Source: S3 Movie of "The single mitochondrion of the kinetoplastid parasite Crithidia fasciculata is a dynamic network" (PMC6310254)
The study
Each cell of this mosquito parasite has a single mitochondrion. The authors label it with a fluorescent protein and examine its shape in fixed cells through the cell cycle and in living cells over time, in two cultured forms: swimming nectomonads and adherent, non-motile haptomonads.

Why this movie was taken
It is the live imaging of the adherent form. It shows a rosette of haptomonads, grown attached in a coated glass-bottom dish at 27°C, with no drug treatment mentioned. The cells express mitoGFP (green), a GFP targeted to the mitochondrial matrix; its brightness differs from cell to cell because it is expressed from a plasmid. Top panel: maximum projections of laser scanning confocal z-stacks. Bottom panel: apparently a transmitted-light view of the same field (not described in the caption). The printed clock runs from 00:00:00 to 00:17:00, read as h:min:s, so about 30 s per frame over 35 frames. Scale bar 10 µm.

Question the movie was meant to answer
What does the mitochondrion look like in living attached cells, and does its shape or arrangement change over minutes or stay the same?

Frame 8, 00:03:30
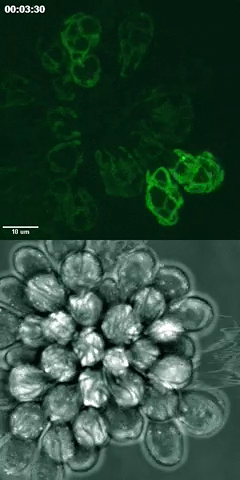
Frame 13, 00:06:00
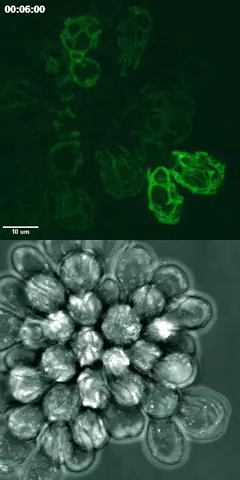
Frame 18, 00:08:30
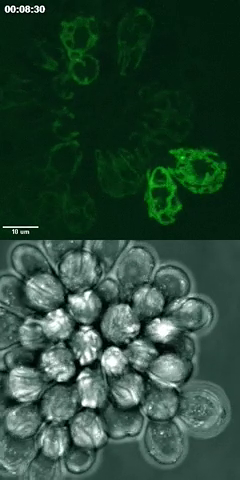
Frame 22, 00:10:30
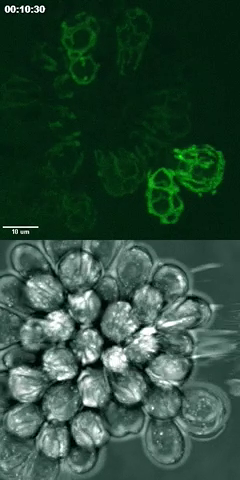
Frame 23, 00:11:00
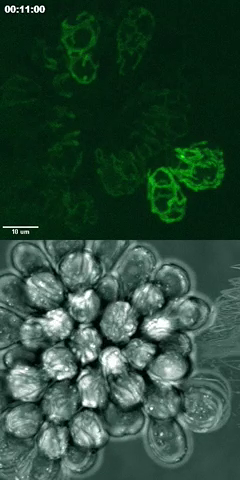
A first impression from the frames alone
One mitochondrion goes from partitioned to open, back to partitioned and to open again within 17 min without visible division. The frames show cross-strands at 00:03:30, one broad opening at about 00:05:30, new partitions between 00:07:00 and 00:14:00, and one broad opening again at 00:15:30. The cell body and its granules barely move. In trypanosomatids, mitochondrial fission has been linked mainly to cell division, so a reversible cycle in a non-dividing cell is worth pursuing. The two open states are about 10 min apart, which could be chance or a slow cycle; two events cannot decide. Real remodelling is my inference, because a slow roll could superimpose strands from the far face.

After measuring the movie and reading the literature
A parasite's mitochondrial net opens and refills repeatedly
In one attached parasite with no visible division, the far end of the single mitochondrion loses its cross-strands, regains them and loses them again within 17 minutes, which fits the rapid remodelling that the source paper already reports and marks with arrows on this same cell.

Each Crithidia cell has one mitochondrion, so a cross-strand lost from its net must have been cut, slid aside or moved out of view. The first reader saw one attached cell whose net was partitioned, open, partitioned and open again. Which of those three causes acted cannot be tested here, because only projections were published.

The pattern itself is real in projection, in one of one target cell. The largest empty circle beyond the inner loop rises to 8.8 pixels at frame 12, falls to 4-7.9 between frames 17 and 30, and reaches 9.3 at frame 32. There is no saturation, repeated frame or large drift, and fading is mild. No furrow is seen.

A maximum projection shows both cell faces at once. The open hole reaches outside background, so strands did not simply remain on the far face. A roll that carried them to the rim, or movement in depth, remains possible: dim strands appear in some frames, and in S4 the depth colour drifts while labelled area falls. Integrated signal does not change with opening, but that test has no positive control.

A slow cycle is not supported. An 11-minute recurrence arises by chance in 10% of AR(1) series, or 20% without the first five frames, and 82% of such series show two or more excursions.

Elsewhere the evidence is mixed. Two other S3 cells form broad openings. One of five other movies, S7, has a cell that alternates irregularly. In S9 a cell opens and largely stays open, S4 loses strands one way, and the S6 cell never opens broadly. Reversal is thus seen in a few cells, not shown to be general.

The source paper reports the behaviour. It describes tubules dividing, fusing and sliding in non-dividing cells, about one event every three minutes in swimming cells, with similar classes in attached ones. Figure 5A is this movie, with arrows on this cell at five of six times and a more open, unmarked panel at 08:00. It omits the two broadest openings and does not comment on the return; Figure 6 and S2 Fig do not plot it. The discussion also argues against the presumption that trypanosomatid remodelling is mainly division-linked. Earlier T. brucei work had asked for live imaging, and paired fission and fusion are known in mammalian cells.

What is left as new is a time course of one cell. Useful next data would be z-stacks and event rates in attached cells.

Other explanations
1. Slow roll: about 9%. For: some granules shift; an inner loop near the roll axis would hardly move; a roll could carry strands to the rim. Against: a maximum projection shows both faces together, so strands cannot stay on one face while the hole is empty; the inner loop and outline persist.
2. Strands leaving and re-entering the imaged depth: about 10%. For: dim strands in frames 18-25 and 33-35; in S4 the median hue shifts 0.40 to 0.21 while labelled area falls 29,517 to 16,163 px, so axial movement or loss at one end of the stack occurs in such a recording. Against, weakly: the detrended integrated signal does not fall when the cell opens (Spearman -0.05, P = 0.79, n = 35), but this test has no positive control and a projection under-counts overlap; sharpness is flat; opening size correlates only weakly with the two neighbours (0.19 and 0.24), against a shared focus shift but not against movement of this cell alone.
3. Bleaching, threshold or compression: about 2%. Against: three thresholds agree, strands are bright.
4. Genuine slow cycle: about 4%; see P = 0.10 and the 82% figure.

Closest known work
Nearest: PMC6310254 (source, opened): same cell and movie; tubule fusion and fission in non-dividing cells. Left as new: only a measured time course of one cell opening, refilling and opening again.
PMC5118809 (opened, passages): T. brucei bloodstream forms, loops, branches and pruning inferred from cell populations; says fission-fusion dynamics were undemonstrated and live imaging was needed.
PMC5421789 (opened, passages): TbDLP in mitochondrial division; same link of fission to division as the first reader's premise; the passages read show no live interphase network imaging.
PMC3359327 (opened, passages): paired fission and fusion within about a minute in HeLa and MEF cells; same reversibility, but separate mitochondria in mammalian cells.
PMC3486901 (not opened, title and opening only): reticulum modelled from fission and fusion.

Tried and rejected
A check segmentation cut through the cell; its hole counts are unusable, and phase correlation fails in frame 5 (passing swimmer). Similarity of the two open states (mean correlation 0.67 vs 0.49 for lag-20 pairs) was not used: chosen after the fact, and smooth openings resemble each other. Lag-20 P of 0.015 was post hoc; replaced by the any-lag test. S3 'UL lower' cell (median 1 px) did not segment. S9 left-cell crop cut the cell; ignored. Excursion counts in S4, S6, S7 and S9 (3, 6, 4 and 5) are not counted as repeats: S6 (phi near 0) is measurement noise yet gives 6, and random series commonly give two or more. Integrated-signal test found nothing but lacks a positive control.

